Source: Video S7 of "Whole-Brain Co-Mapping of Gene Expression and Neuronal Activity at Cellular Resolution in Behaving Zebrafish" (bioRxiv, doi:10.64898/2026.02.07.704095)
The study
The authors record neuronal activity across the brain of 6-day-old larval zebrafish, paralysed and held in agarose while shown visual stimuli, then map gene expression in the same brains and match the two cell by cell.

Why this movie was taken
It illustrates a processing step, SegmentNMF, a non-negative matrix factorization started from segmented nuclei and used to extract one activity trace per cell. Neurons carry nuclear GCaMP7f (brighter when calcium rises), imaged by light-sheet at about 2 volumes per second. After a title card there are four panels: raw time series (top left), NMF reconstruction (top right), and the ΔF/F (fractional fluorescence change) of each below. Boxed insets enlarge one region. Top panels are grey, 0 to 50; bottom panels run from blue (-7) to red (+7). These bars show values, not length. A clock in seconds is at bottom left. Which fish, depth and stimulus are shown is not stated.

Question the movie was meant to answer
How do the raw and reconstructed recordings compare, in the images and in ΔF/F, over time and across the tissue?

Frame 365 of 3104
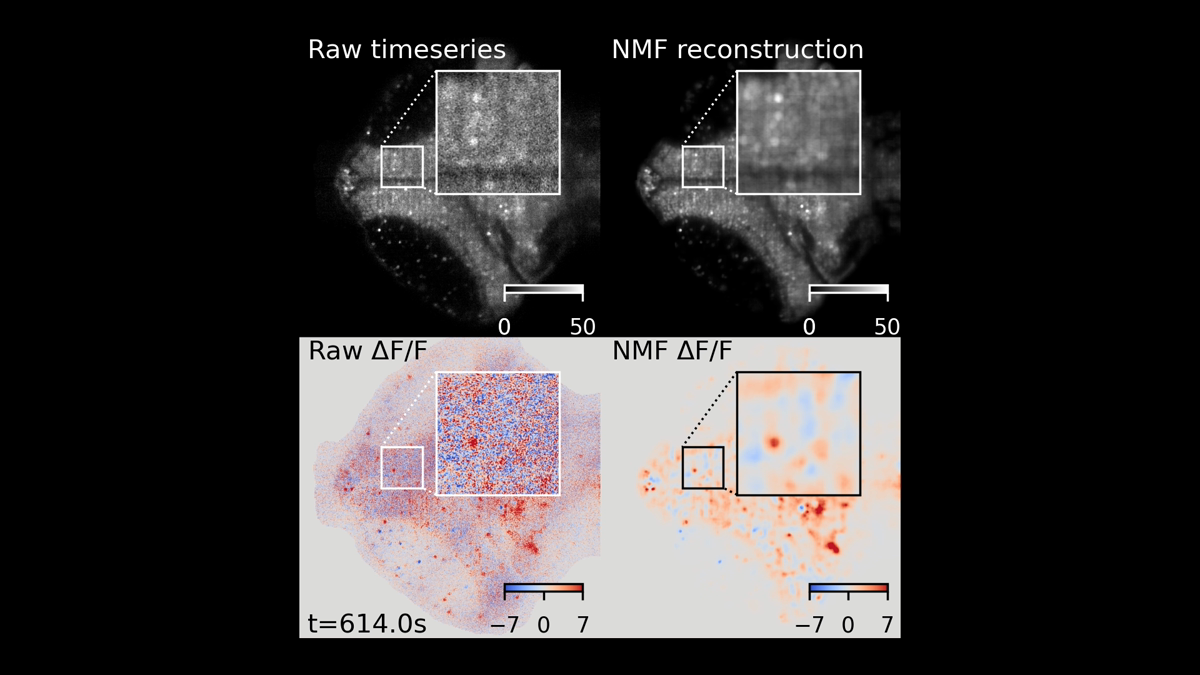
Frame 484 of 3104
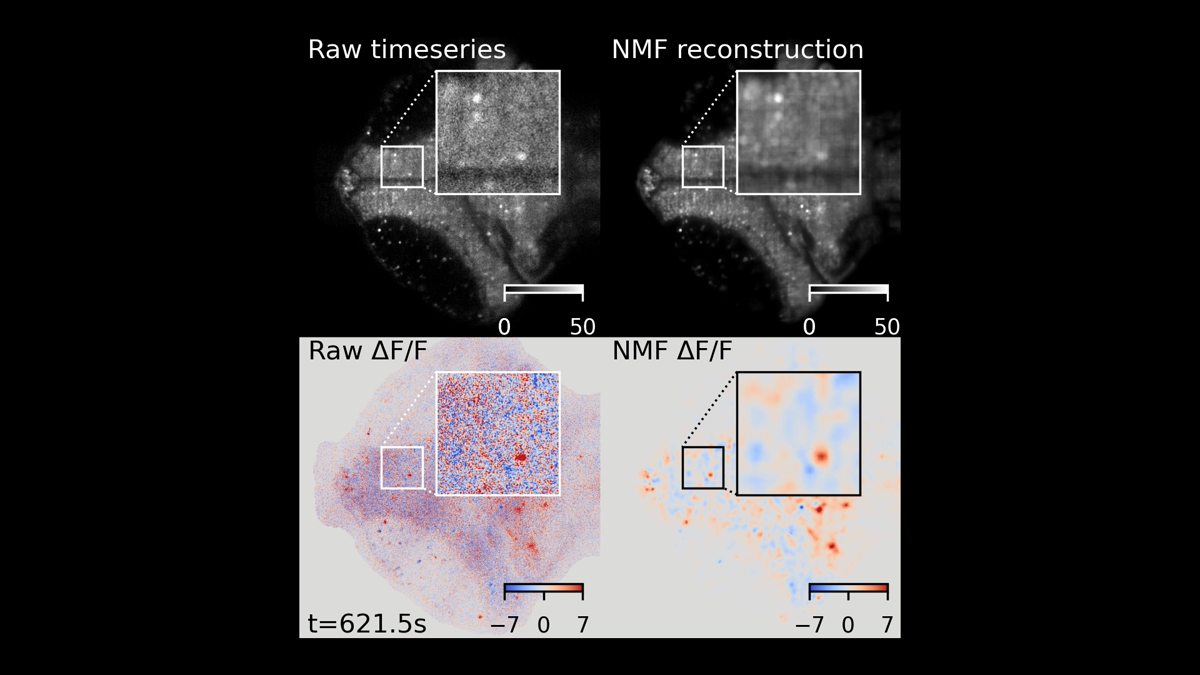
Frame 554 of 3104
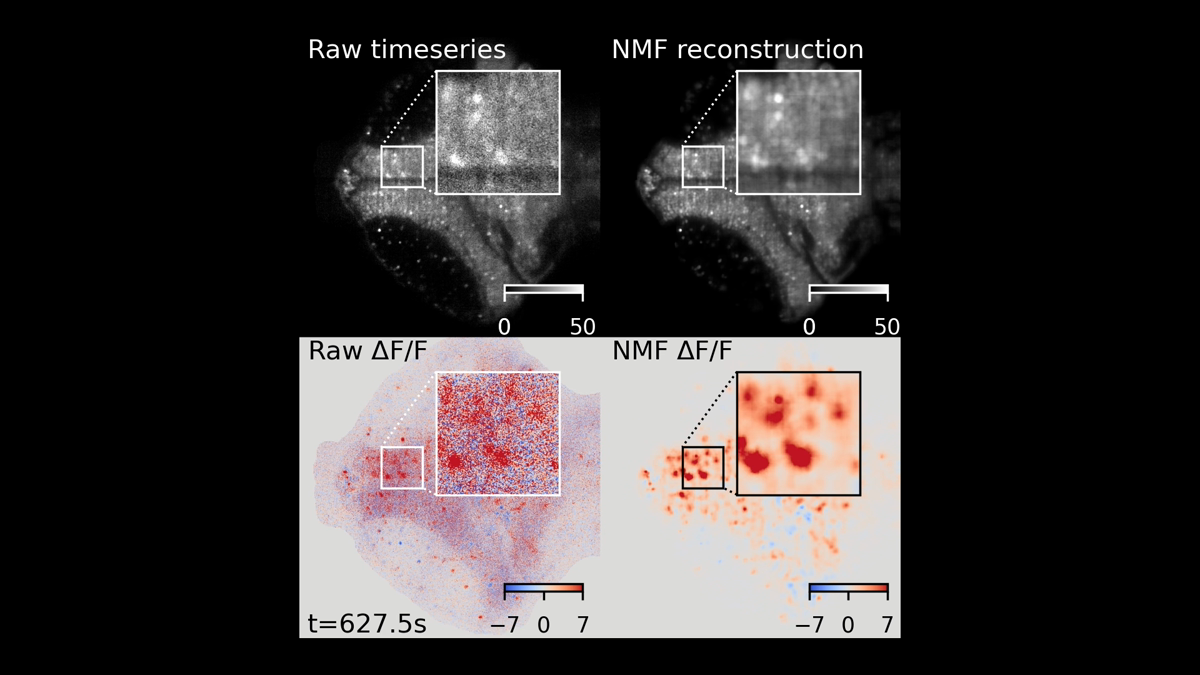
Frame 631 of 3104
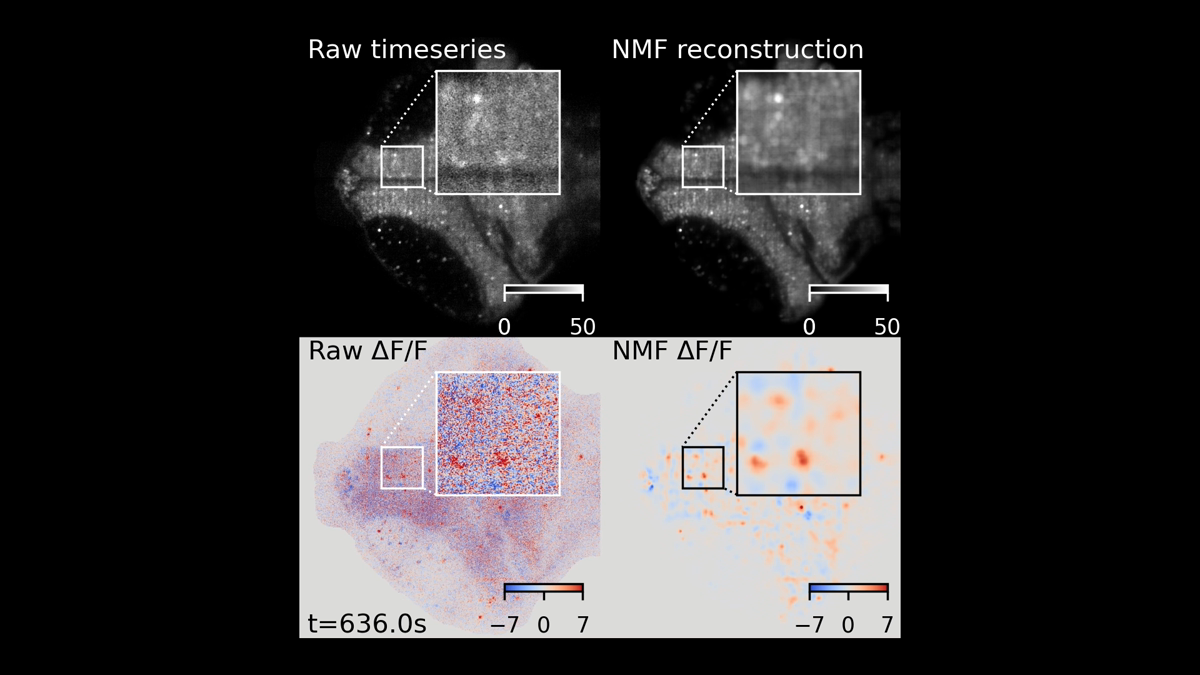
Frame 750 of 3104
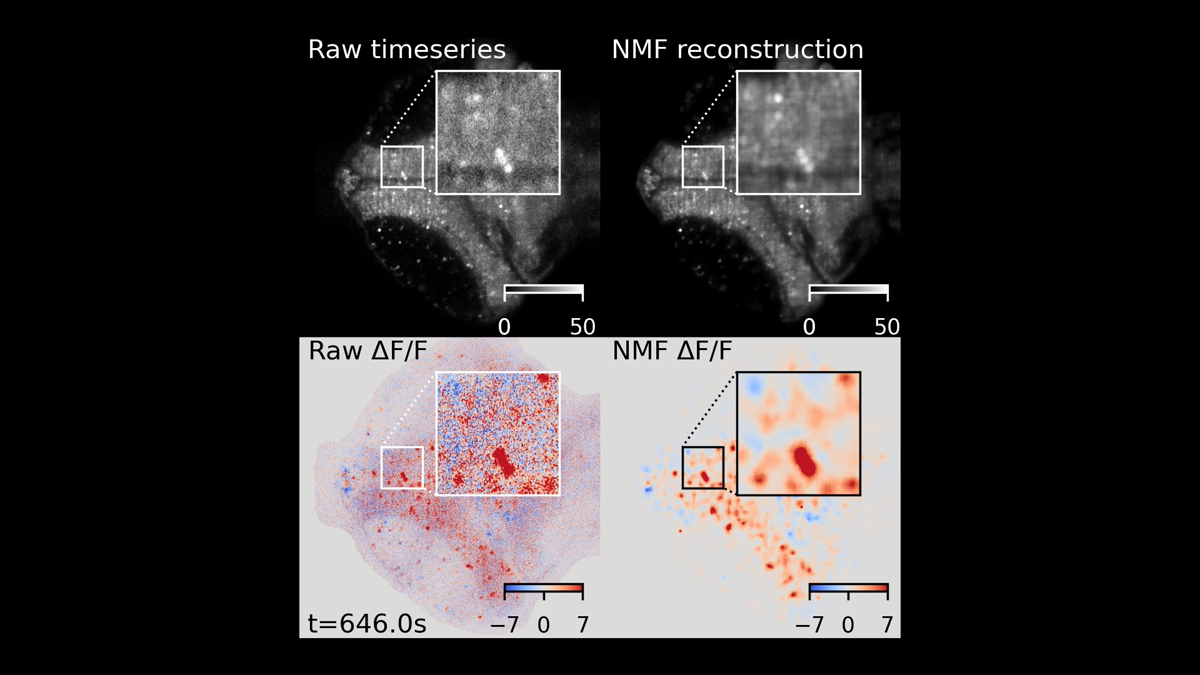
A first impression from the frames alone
The posterior/tip pattern at 614 s may recur at 750 s, extending the 137 s cycle beyond the enlarged forebrain. At 614 s (frame 365) a medial posterior site, a more lateral posterior patch and a few tip cells are high while the enlarged neurons stay mostly near baseline. At 750 s (frame 2017), about 136 s later, nearly the same constellation is high. The notes based the 137 s repeat on forebrain midline sites only. If this match holds, the opening 27 s is the tail of an earlier cycle and posterior neurons follow the same sequence. Caveats: the medial focus is displaced by about a cell between the two times, the two posterior sites are also high together at 701-708 s, and the 614 s event lacks the strong group between tip and enlarged region seen at 750 s. The stimulus link is inference.

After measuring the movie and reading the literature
Activity behind the eye repeats every 137 seconds
Cells behind the eye that became active at about 612 s in one larval zebrafish rose again at about 749 s, most likely because the fish was shown the same 136-second train of eight visual stimuli again, as the paper's protocol describes.

One plane of one larval zebrafish brain is shown for 225 s. The question is whether cells active behind the eye at 614 s are active again at 750 s within a repeating cycle. Two tests that would settle the cause, alignment to the stimulus log and to swimming, cannot be run: neither record comes with the movie.

Decoded frames are out of order, so I sorted them by the burned-in clock into 451 steps. Within 100-170 s, the map correlates best with itself at 137.0-137.5 s in all five regions. This beats a phase-randomised null in posterior, forebrain, inset and remaining tissue, but not at the tip (p=0.27), where a 187.5 s lag is stronger. The raw panel shows the same lag, and the tissue does not drift.

The pair itself is less clean. The posterior map at 614 s matches 750 s at 0.68 but 707 s at 0.61; the tip matches 704 s better (0.72 against 0.30); the forebrain does not match (0.02). The brightest medial nucleus differs. Rises at onset are more alike: the four posterior nuclei, of 38, that rise most at 749 s are four of the five that rise most at 612 s. The bright spot seems displaced because one nucleus was already active before 612 s and quiet before 748 s. Across slots, rises eight apart are the most similar in five of five regions, though only five pairs exist and two posterior pairs are weak (0.25, 0.35). The group behind the tip is active only at 750 s.

The Methods supply the period: eight stimuli of 17 s, 136 s per train, ten trains. I infer that the 1% excess is a nominal clock. Against a simple reading, the strongest rhythm of the posterior mean is 27.4 s, not 17 s, as would be seen if these cells answer some stimuli only, which is untested. The opening 27 s repeats 137 s later in posterior, rest and inset, but not best at that lag in the outer forebrain (189 s) or tip (184.5 s). So the opening is probably the end of an earlier train, shown for some regions.

If the clock starts with the session, 612 and 749 s fall near leftward motion; onsets lead the prediction by 1-2 s, so the name is a guess.

The paper states the protocol and plots averaged trials (Fig 5A); motion responses in pretectum and tectum are known (PMC6441171). The posterior repeat is real in this clip and ordinary; the tip claim is not established.

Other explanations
1. Slow or spontaneous activity matching by chance. Against: null p=0.01 posterior, at most 0.003 forebrain, rest, inset. For: one repeat only; p=0.27 at the tip. About 5% for the posterior, 40% for the tip.
2. Swims or turns evoked by the stimuli rather than sensory drive. Same period expected; no swim trace for this clip. Not separable; about 35% as a contributor to posterior and tip signal. This is a version of the stimulus explanation, not an alternative to the period.
3. Generic response to every 17 s slot. Against: posterior mean step r at slot lags 1-7 is -0.15 to 0.36, against 0.54 at lag 8. For: lag 3 (0.36) and lag 11 (0.38) are not negligible, so some cells respond in several slots; (231,208) and (236,212) also rise at 698 s.
4. Artefact. Decode order scrambled but corrected; no drift; raw panel agrees. Saturation hides level differences in the brightest nuclei. Under 3%.
5. Different nuclei at the two times. True for the brightest medial spot; not for the step responses, 4 of 4 in the first five.

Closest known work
Nearest: PMC6441171 (opened, passages): direction-selective motion responses of pretectal and tectal neurons in larval zebrafish. Same: midbrain/pretectal responses to whole-field motion, if that is what these sites show. Differs: controlled directions, many fish, identified anatomy; here neither site nor stimulus is identified.
PMC8334359 (opened, passages): review; optic-flow cells in pretectum are roughly clustered.
PMC4548223 (opened, passages): dorsal telencephalon responds to light but not dark flashes; bears only on the forebrain bursts.
PMC10727501 (abstract only): cell classes under repeated dark flashes.
Left as new: nothing biological; only that this clip can be tied to the train length from its pixels.

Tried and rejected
File order as time order: rejected, clock scrambled. Tip as an equal part of the repeat: not upheld; 187.5 s lag peak is larger and the null is not beaten, only the step maps support it. Same brightest nucleus at both times: rejected. Drift or NMF artefact: rejected. Naming the stimulus: not settled; Methods text (light then dark) and Figs S2A and 5A (dark then bright) list opposite flash orders, and an S8 panel has its main rise before the second bar, unlike Fig 5A.

